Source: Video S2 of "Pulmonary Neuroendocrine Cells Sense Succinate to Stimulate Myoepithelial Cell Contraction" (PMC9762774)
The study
The authors study submucosal glands (SMGs) from newborn pig trachea, and test whether and how the glands respond to succinate, a metabolite present in the liquid lining the airway surface.

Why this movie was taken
It compares live glands given succinate with glands given methyl succinate, a related compound reported not to stimulate the succinate receptor SUCNR1. Tracheal epithelium with its glands was peeled off the cartilage and smooth muscle, anchored gland side down in a dish and imaged ex vivo at 37 °C. Grey is transmitted light (bright field); red is a fluorescent antibody to EPCAM, an epithelial cell marker. Left panel: 10 mM methyl succinate; right panel: 10 mM succinate. Three glands per treatment (SMG1 to SMG3 in the labels) appear to be shown one after another, with the clock probably restarting for each. One image every 30 s; the printed clock (min:s) runs from 00:00 in the first frame to 05:30 in the last. A label indicates when the compound is added. Scale bar 20 µm. Genotype is not stated for this movie.

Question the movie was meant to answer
Does the size or shape of the glands change after succinate is added, compared with methyl succinate?

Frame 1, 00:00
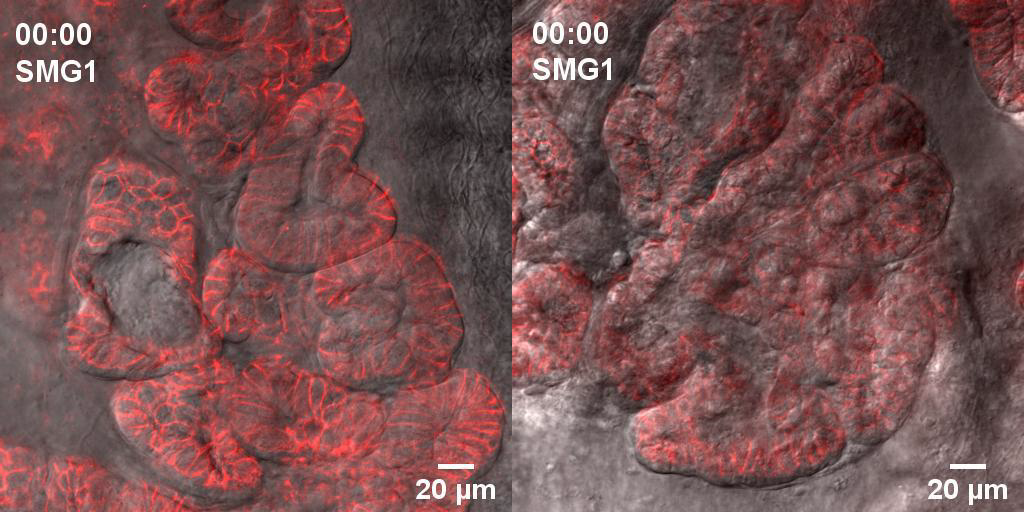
The gland is a branched secretory tree severed from its outside nerves, and here it sits at baseline, since no addition label is shown yet. Local neurons may survive: sheep tracheal mucosa freed of muscle and cartilage keeps part of its nerve plexus (PMC4510617). The rounded lobules are the blind ends of tubules and acini, where a single layer of epithelial cells surrounds a narrow lumen. EPCAM marks the borders between these cells: in the methyl succinate gland they radiate like spokes where the wall is cut lengthwise and form a honeycomb where cells are seen end-on. One lobule there surrounds a wide unlabelled space, possibly a dilated lumen. The succinate gland has patchier EPCAM, clearest as short stripes along its lowest lobule, probably from uneven antibody access or focal depth; its smooth outer edges appear intact.

In airway glands generally, serous and mucous cells release fluid, antimicrobial proteins and mucins into ducts leading to the airway surface. Nerve-released acetylcholine raises calcium, driving secretion and probably contraction of the myoepithelial cells, which wrap the acini in newborn pig glands (PMC8794846); this label does not identify them.

The experiment asks whether succinate, probably through SUCNR1, can change the gland's shape directly. Squeezing by myoepithelium, emptying of lumens or loss of cell water could each shrink lobules. Methyl succinate controls for adding a similar compound, and the starting outlines provide the reference.

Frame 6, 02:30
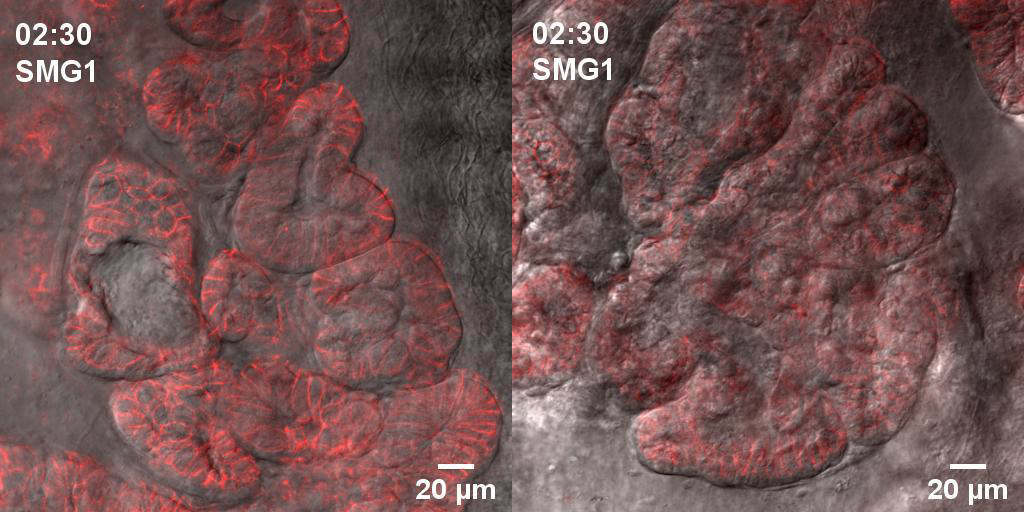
Both glands are still at rest: no addition label has appeared, and over these two and a half minutes neither changes size or shape. The outline area of each stays constant to within about 0.5%. In the methyl succinate gland, the lobules shift together by only a few micrometres at most, as expected from slight movement of the tissue or of focus. The wide space neither fills nor empties, and its epithelial wall keeps its thickness. The succinate gland keeps its outer contour and the clefts between its lobules.

Without central nerve input, then, the myoepithelium produces no visible squeezing, and any basal secretion is too slow, or too well balanced by fluid entry, to change the outlines. Surviving local neurons, if any, are not driving visible contraction either. Warming and handling are not collapsing the glands, so a later rapid shape change would be easier to link to an added compound. EPCAM dims somewhat in both glands while the cell borders keep their pattern, probably bleaching or slight defocus rather than loss of the protein.

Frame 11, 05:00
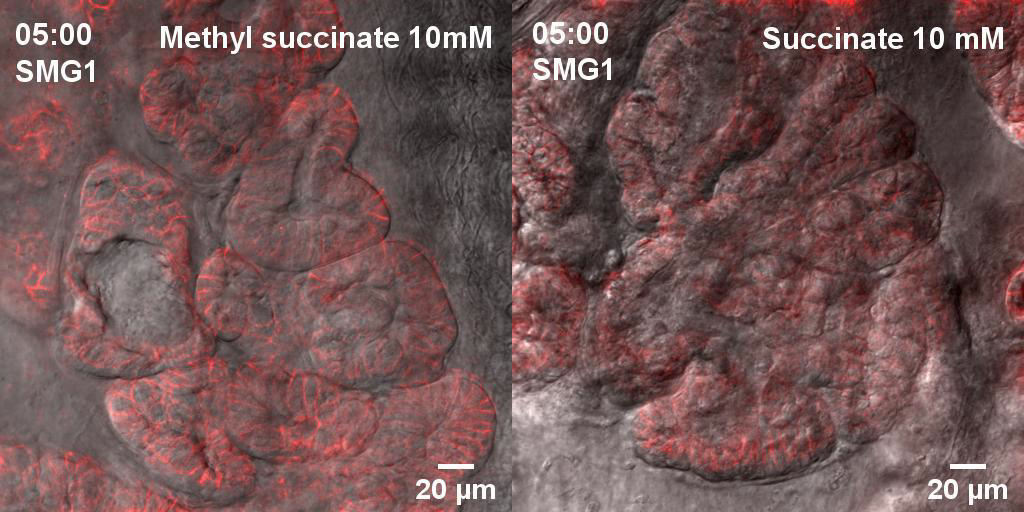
The succinate gland compacts after addition, while the methyl succinate gland keeps its size. With both compounds labelled from 03:00, nothing changes at 03:30, but at 04:00 the succinate gland is already drawing in, and by 05:00 its cross-section is about 5% smaller than before addition. The right-hand lobules have moved inward by roughly 7 to 8 µm and the lowest lobule shortens. The opposite margin moves only about 2 to 3 µm, its lower part leftward with neighbouring tissue, so drift of the whole field does not explain the narrowing. Individual lobules shrink too, by about 7 to 9%, rather than only crowding together. Connective tissue beside the right-hand lobules moves inward with them, probably pulled by the gland, although a pull from outside is not excluded.

The methyl succinate lobules shift together by about 3 µm with less than 1% change in area, and the wide space stays open. Adding a similar compound at the same concentration therefore does not reproduce the change.

Myoepithelial squeezing and secretory fluid loss could both contribute, probably downstream of SUCNR1; no lumen can be followed emptying here. EPCAM stops fading in the succinate gland while it keeps bleaching in the control, compatible with labelled cells packing closer or with a shift of focus.

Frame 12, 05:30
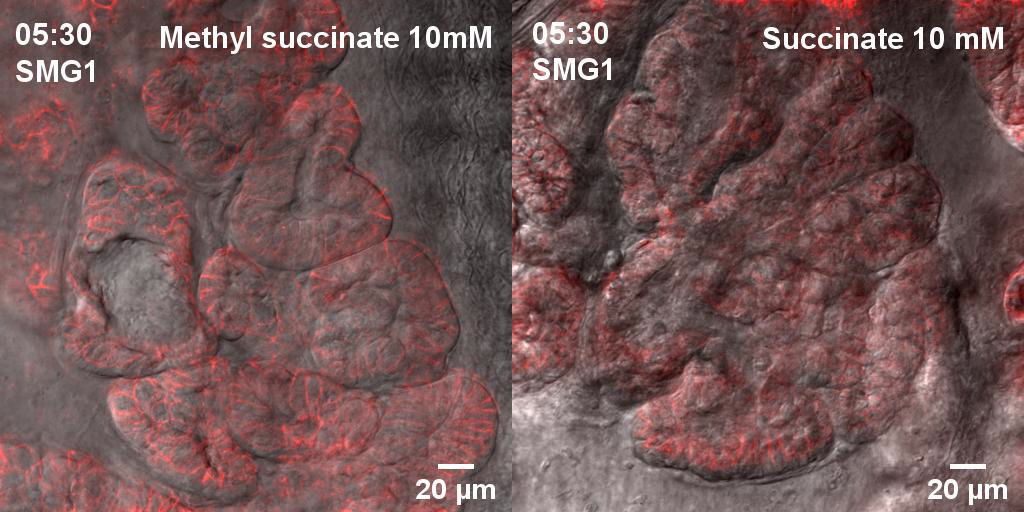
The succinate gland is still compacting two and a half minutes after addition. Its cross-section falls a little further, to between 6 and 7% below baseline, and the right-hand lobules sit about 1 to 2 µm further inward. The upper part of the opposite margin now moves inward by a similar small amount. A single step of this size is close to frame-to-frame movement and counts mainly because it continues an earlier, steady trend. The lobules do not spring back, so the response is not a brief twitch. Sustained myoepithelial tension or continuing loss of fluid from cells or lumens would both fit, and a steady pull from surrounding tissue remains possible.

The methyl succinate gland moves as one piece by about 1 to 2 µm: the lobules, the wide space and nearby EPCAM-marked cells outside them shift together. The wall around the space keeps its thickness and the cell borders keep their pattern, so this is tissue drift rather than contraction or emptying. In this first pair, only the succinate gland changes shape, and modestly; the remaining glands must show whether that repeats.

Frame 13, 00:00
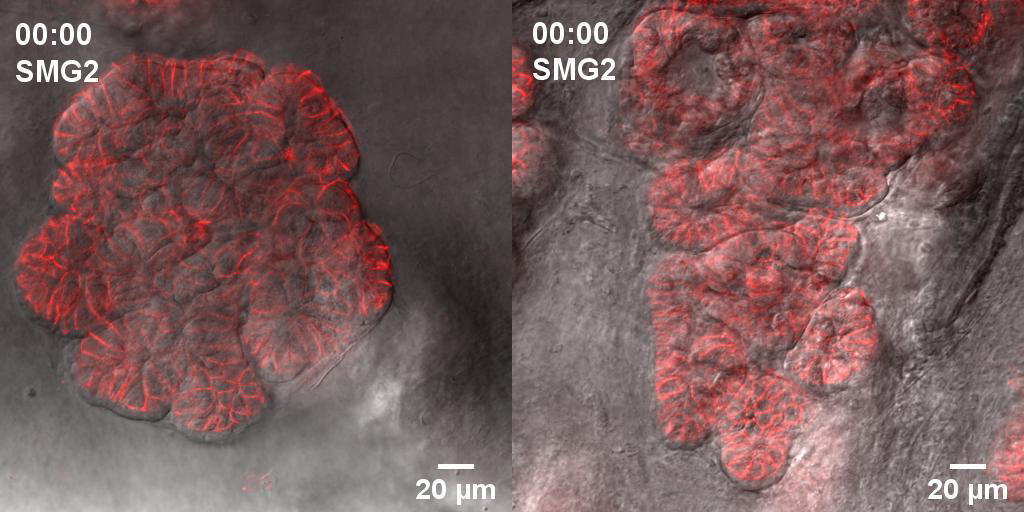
The second pair of glands is at rest: the clock has restarted with no compound labelled, so the differences from the last frame are between glands, not responses. The methyl succinate gland is a compact cluster of lobules about 200 µm across, its whole margin in view. EPCAM outlines tall cells radiating inward at its edge and a honeycomb where cells are seen end-on.

The succinate gland is a branching chain of lobules continuing out of view, so its lower blind ends offer the clearest test. In one of these, cells converge on a small dark centre, probably a narrow lumen; an upper lobule surrounds a wider unlabelled space, possibly a dilated one. A neighbouring side lobule stands partly free, so its shrinkage could be told apart from drift of the whole gland. EPCAM borders are clearer than in the first succinate gland, so narrowing of cells or closing of lumens should be easier to detect.

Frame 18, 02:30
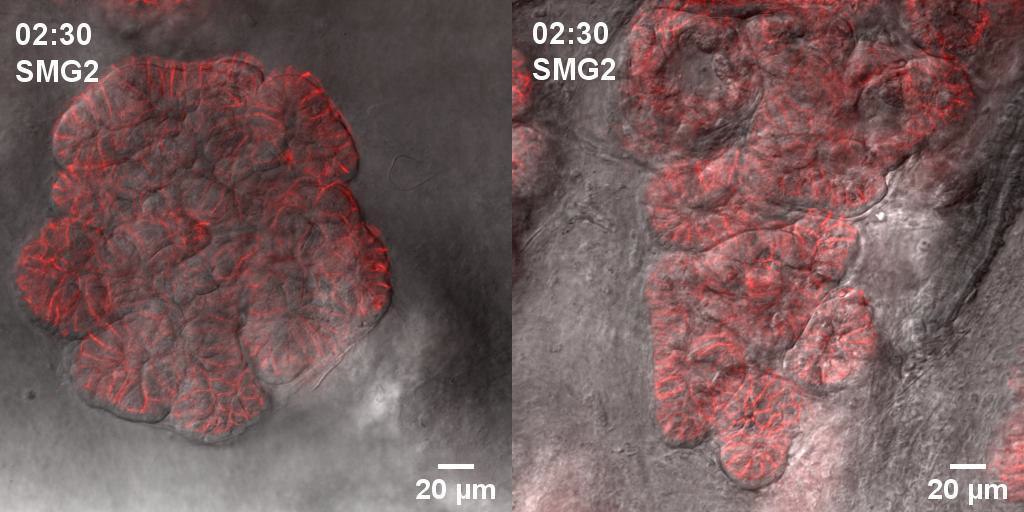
Both glands in this second pair stay at rest: no compound has been labelled yet, and over two and a half minutes neither margin moves beyond the small jitter between frames. In the succinate gland, the wide unlabelled space in the upper lobule stays open and the cells in the lower blind end still converge on the same small dark centre. The partly free side lobule keeps its size and its distance from the main chain, so there is no sign of spontaneous squeezing or lumen emptying before stimulation.

The methyl succinate cluster also keeps its full outline and the clefts between its lobules. EPCAM dims gradually in both glands while the borders stay largely in place, again more consistent with bleaching or a slight focus change than with cells rearranging. This second stable baseline supports the earlier reading that glands severed from their central nerves hold their shape at rest, so any compaction after addition would be easier to attribute to the compound.

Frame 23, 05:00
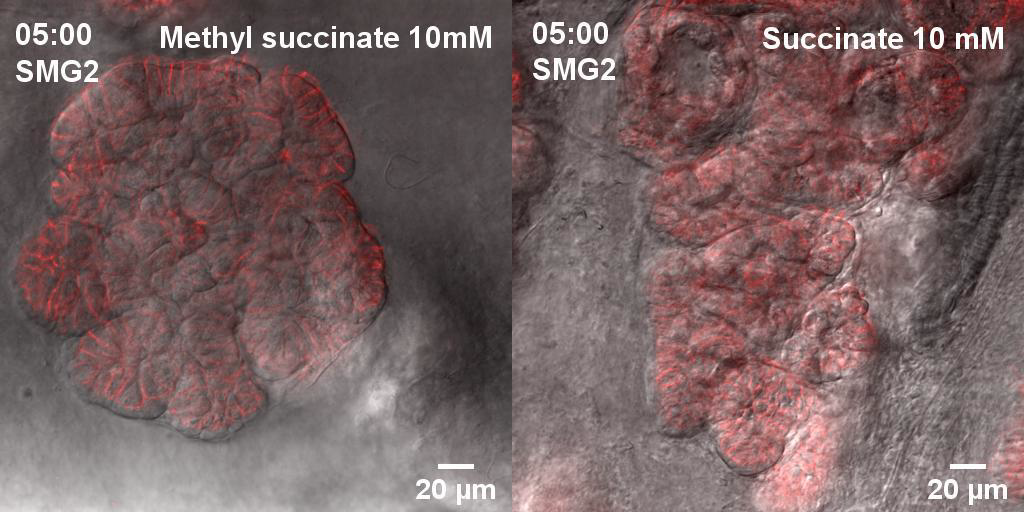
The succinate gland responds again, this time with its lobules drawing in and one surface buckling. After both compounds are labelled at 03:00, no change is visible at 03:30; movement is clear by 04:00. By 05:00 the lowest blind end has retracted toward the gland body by about 8 µm, roughly 6 µm of it relative to the upper lobules, and its neighbour draws up by 5 to 6 µm. The partly free side lobule is also carried toward the gland body, by about 5 to 6 µm, and its cross-section shrinks by nearly a tenth. Its margin, slightly lobed at the start, becomes deeply scalloped, with rounded cells bulging between indentations. The whole gland's cross-section falls by about 4%.

Such scalloping fits myoepithelial processes tightening over the epithelium, as in other glands where these cells form a contractile basket. Uneven cell water loss could also buckle it. Deeper lobules come into focus nearby, so a depth shift probably exaggerates the relief. The wide space in the upper lobule stays open and almost unchanged, so visible emptying of that lumen is not part of the response.

The methyl succinate cluster keeps its clefts and smooth contour; it shifts as a unit by about 2 µm and its area changes by less than 2%. The succinate response therefore repeats, modestly and unevenly, in a second gland.

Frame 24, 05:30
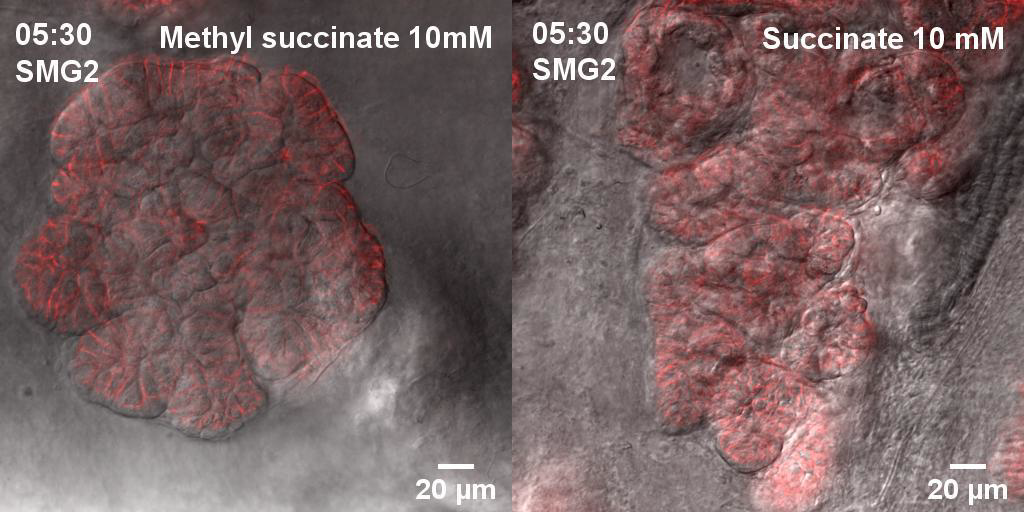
The succinate gland keeps its contracted shape and tightens a little more, without relaxing. Its lowest blind end draws up toward the gland body by roughly 1 to 2 µm, near the size of frame-to-frame movement but in the same direction as before. The partly free side lobule changes little, and its bulges and indentations persist, so the buckling is a maintained state rather than a passing twitch.

Adjacent connective tissue shifts slightly the same way. The shortening epithelium probably drags it, but movement of the surrounding tissue could account for part of this small step. The wide space in the upper lobule remains open. Sustained myoepithelial tension and continued cell water loss both remain possible, since neither contractile cells nor fluid is labelled.

The methyl succinate cluster keeps its clefts, smooth margin and EPCAM pattern. Across two pairs, the clear shape change is confined to succinate and lasts to the end of recording.

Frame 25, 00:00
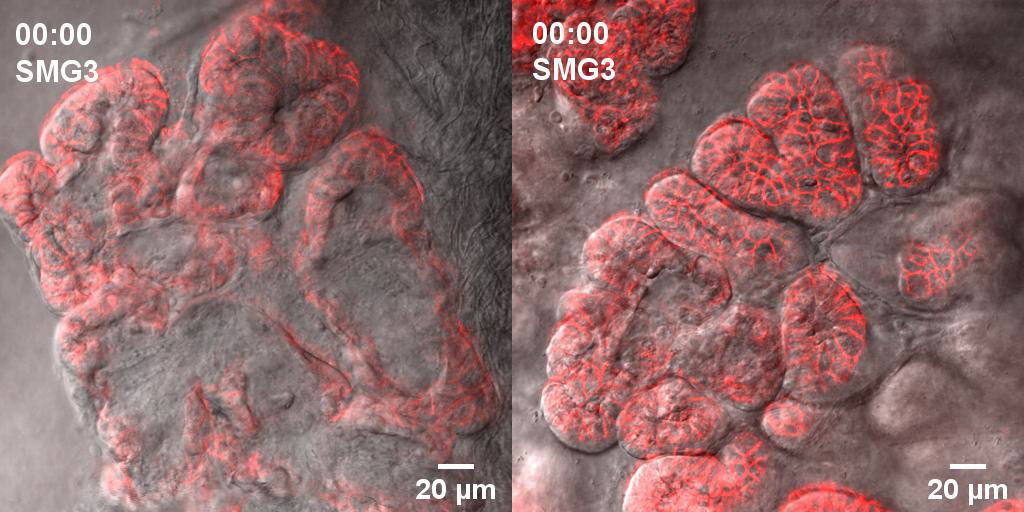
The third pair of glands is at rest: the clock has restarted with no compound labelled, so the differences from the previous frame are between glands, not responses.

The methyl succinate gland has an open architecture. Its EPCAM-marked epithelium folds around several wide unlabelled spaces, the largest over 100 µm long. These are probably dilated lumens or a collecting duct, perhaps holding retained secretion, although poor antibody access to deeper cells could also leave them unlabelled.

The succinate gland consists of plumper lobules separated by clefts of connective tissue. EPCAM outlines a crisp honeycomb where cells are seen end-on; in one lobule the cells are cut lengthwise and converge on a narrow midline, probably a nearly closed lumen. The margins are smooth, without the scalloping that followed succinate in the second pair, so new buckling or cell narrowing should be easy to recognise.

Because the two glands differ in architecture and perhaps stiffness, each is best compared with its own baseline.

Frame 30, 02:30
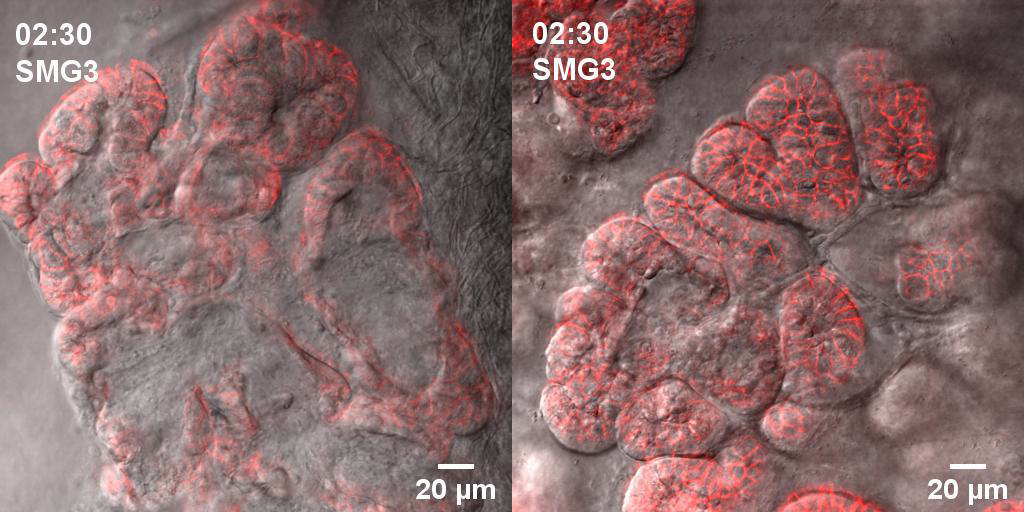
Both glands in this third pair remain at rest: no compound is labelled yet, and neither gland contracts or buckles over two and a half minutes. In the methyl succinate gland, the wide unlabelled spaces keep their outlines and the epithelium around them keeps its thickness, so any fluid entering and leaving them is balanced or too slow to see.

The succinate gland keeps its plump lobules, smooth margins and clefts. Some lobules shift by only about 1 to 2 µm, without shrinking. In its uppermost right lobule, the EPCAM honeycomb gives way gradually to cells converging on a dark centre, while the lobule's outline hardly changes. This is probably a slightly different focal plane through the same cells, as rearrangement or lumen closure should also alter the contour.

EPCAM dims again in both glands, as in the earlier baselines. All three pairs therefore hold their shape before addition, which makes spontaneous contraction an unlikely source of the earlier succinate responses.

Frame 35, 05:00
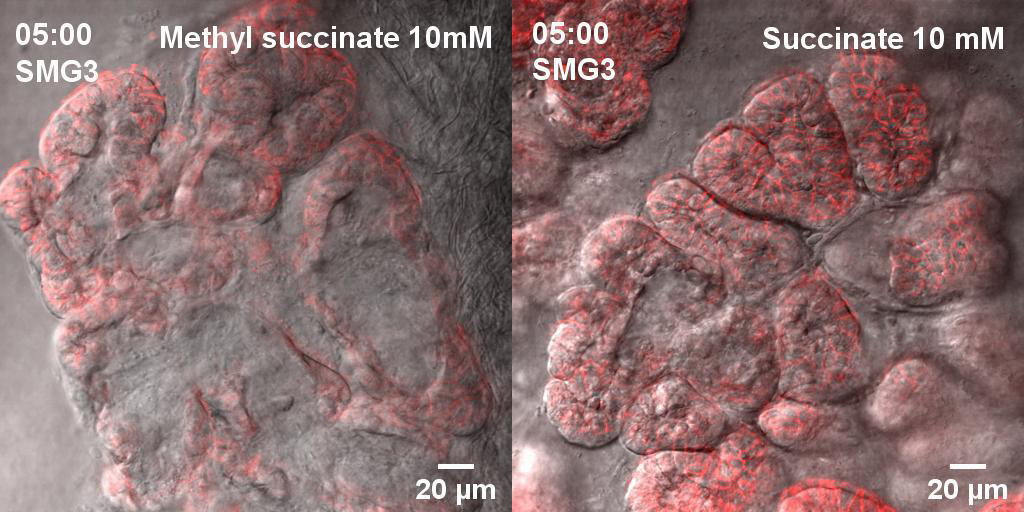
The succinate gland contracts after addition at 03:00, so the response appears in a third gland, about as strongly as in the others. Nothing clear shows at 03:30; by 04:00 the gland has begun to draw in, and by 05:00 its cross-section is about 5% smaller, with most individual lobules down by 6 to 9%. The right-hand lobules move inward by roughly 4 to 5 µm and the lower-left corner by 3 to 4 µm, with deeper notches between its lobules, while the two uppermost lobules narrow the gap between them. The tip of a neighbouring gland retracts about 7 µm away from this gland, so the connective tissue between them widens by several micrometres. Two glands drawing apart argues against simple sideways drift and suggests that the neighbour responds as well.

Part of the change is depth: deeper lobules along the right side come into focus, the EPCAM honeycomb of the upper lobules breaks into a finer pattern, and spoke-like borders in a right-hand lobule fade. Contraction could lift or tilt the tissue, but a focus shift could do the same, so narrowing of individual cells or lumens cannot be judged. Myoepithelial tightening, with or without fluid loss, remains the probable cause.

The methyl succinate gland keeps its folds and wide spaces open, with less than 1% change in area, though its different architecture makes it an imperfect match.

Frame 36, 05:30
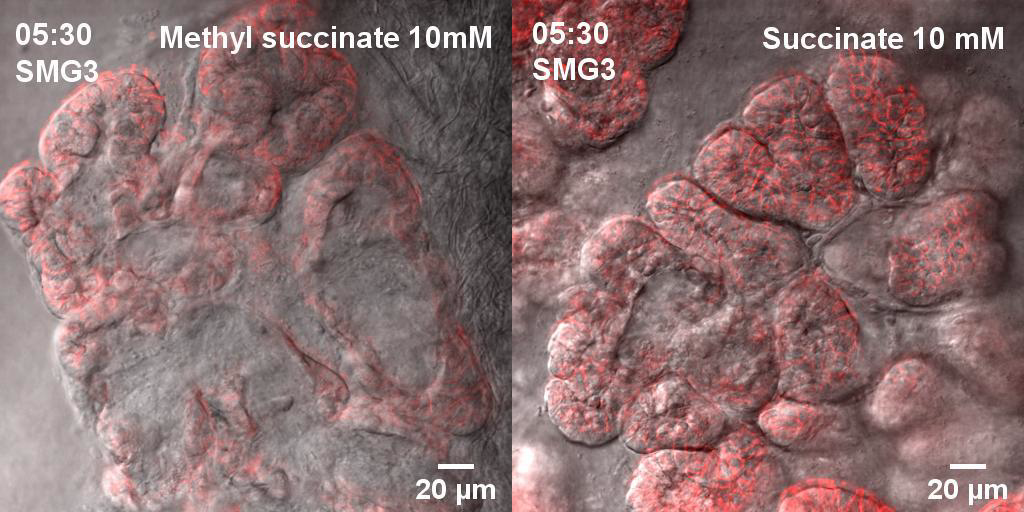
The succinate gland goes on tightening to the end of recording, though more slowly: its cross-section reaches about 6% below baseline, with the right-hand lobules about 1 µm further inward and the notches between lobules still deep. The tip of the neighbouring gland withdraws roughly 2 µm further, in its earlier direction, which could be its own response or a pull from surrounding tissue. EPCAM borders in the upper and middle lobules keep the finer pattern seen at 05:00, probably a changed focal depth rather than cells narrowing.

The methyl succinate gland keeps its folds and wide spaces open. Across three pairs, succinate is followed by a modest, uneven compaction that first shows between half a minute and a minute after the label and does not relax. At 05:30 the succinate glands have lost about 5 to 7% of their cross-section, against 0.7 to 1.5% for methyl succinate. That delay fits a receptor signal, perhaps SUCNR1 raising calcium directly or through another cell, and sustained myoepithelial tension, with or without fluid loss. Such squeezing would help push secretions toward the airway surface. Receptor, calcium, contractile cells and secreted fluid are all unmeasured here, so the movie supports a succinate-specific shape change more firmly than its mechanism.

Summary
Airway submucosal glands are branched secretory trees: lumen-facing epithelial cells secrete fluid and mucins, and in newborn pigs myoepithelial cells wrap the acini (PMC8794846) and probably squeeze them. Here the glands are severed from their central nerves, though local neurons may survive, and EPCAM marks only the epithelium. From 00:00 to 02:30 all six glands held their shape, with outline areas steady to within about 1%. Both compounds were labelled from 03:00.

By 04:00 all three succinate glands were compacting, and none had relaxed by 05:30, when their cross-sections were about 7%, 5% and 6% below baseline (SMG1 to SMG3). In SMG1, lobules on one side moved inward 7 to 8 µm by 05:00 while the opposite margin moved 2 to 3 µm. In SMG2, a blind end retracted about 8 µm and a side lobule shrank by nearly a tenth and became scalloped. In SMG3, lobules moved inward 3 to 5 µm while a neighbouring gland's tip withdrew the other way, though focus changed too.

Methyl succinate glands mostly drifted as a unit by 3 µm or less, changed area by only 0.7 to 1.5%, and kept their wide spaces open. Myoepithelial tightening downstream of SUCNR1 is probable, and fluid loss could contribute, but neither was measured.

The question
Yes: after succinate the glands become more compact and, clearest in one, scalloped, whereas methyl succinate glands keep their shape. The movie answers this well for outline size, and only partly for volume. The direction and timing repeat in three pairs, clearest when 02:30 is compared with 05:30 in SMG1 and at the SMG2 blind end and side lobule. SMG3 contracts about as much, but is harder to interpret cell by cell because its lobules change focal plane.

The effect is small. For comparison, oxytocin shrinks mouse lacrimal acini by about 20% in area (PMC6028591). A single plane cannot give volume or fully separate shrinkage from tilting, although nearly every lobule shrinking argues against tilt alone. Three glands per treatment, differing in architecture, are few. The movie does not show whether SUCNR1, contraction or secretion causes the change.

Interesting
First, compaction starts between half a minute and a minute after the addition label in all three succinate glands, then continues steadily. This could reflect diffusion through connective tissue, or signalling through an intermediate cell before contraction. In mouse trachea, succinate acts on brush cells that release acetylcholine (PMC10396310), but newborn pig glands had no detected tuft cells (PMC8794846), so any relay here may differ. The delay is fairly certain, its cause unknown. Calcium imaging in epithelial and myoepithelial cells during fast perfusion, with a dye to time arrival, would separate these.

Second, the SMG2 side lobule shrinks and buckles while the wide space in an upper lobule stays open and almost unchanged. Force may be local, set by uneven myoepithelial coverage, or cells may lose water unevenly. Confidence is moderate, since focus exaggerates relief. Volumetric imaging with a myoepithelial marker, with myosin or chloride-transport inhibitors, would test this.

Third, tissue beside the SMG1 gland moves inward, and in SMG3 the connective tissue between two glands widens as they draw apart. Contracting glands probably pull on shared matrix, though other contractile tissue could move them. Confidence is moderate for SMG3 and low for SMG1. Tracking beads in the matrix around isolated and embedded glands would help.

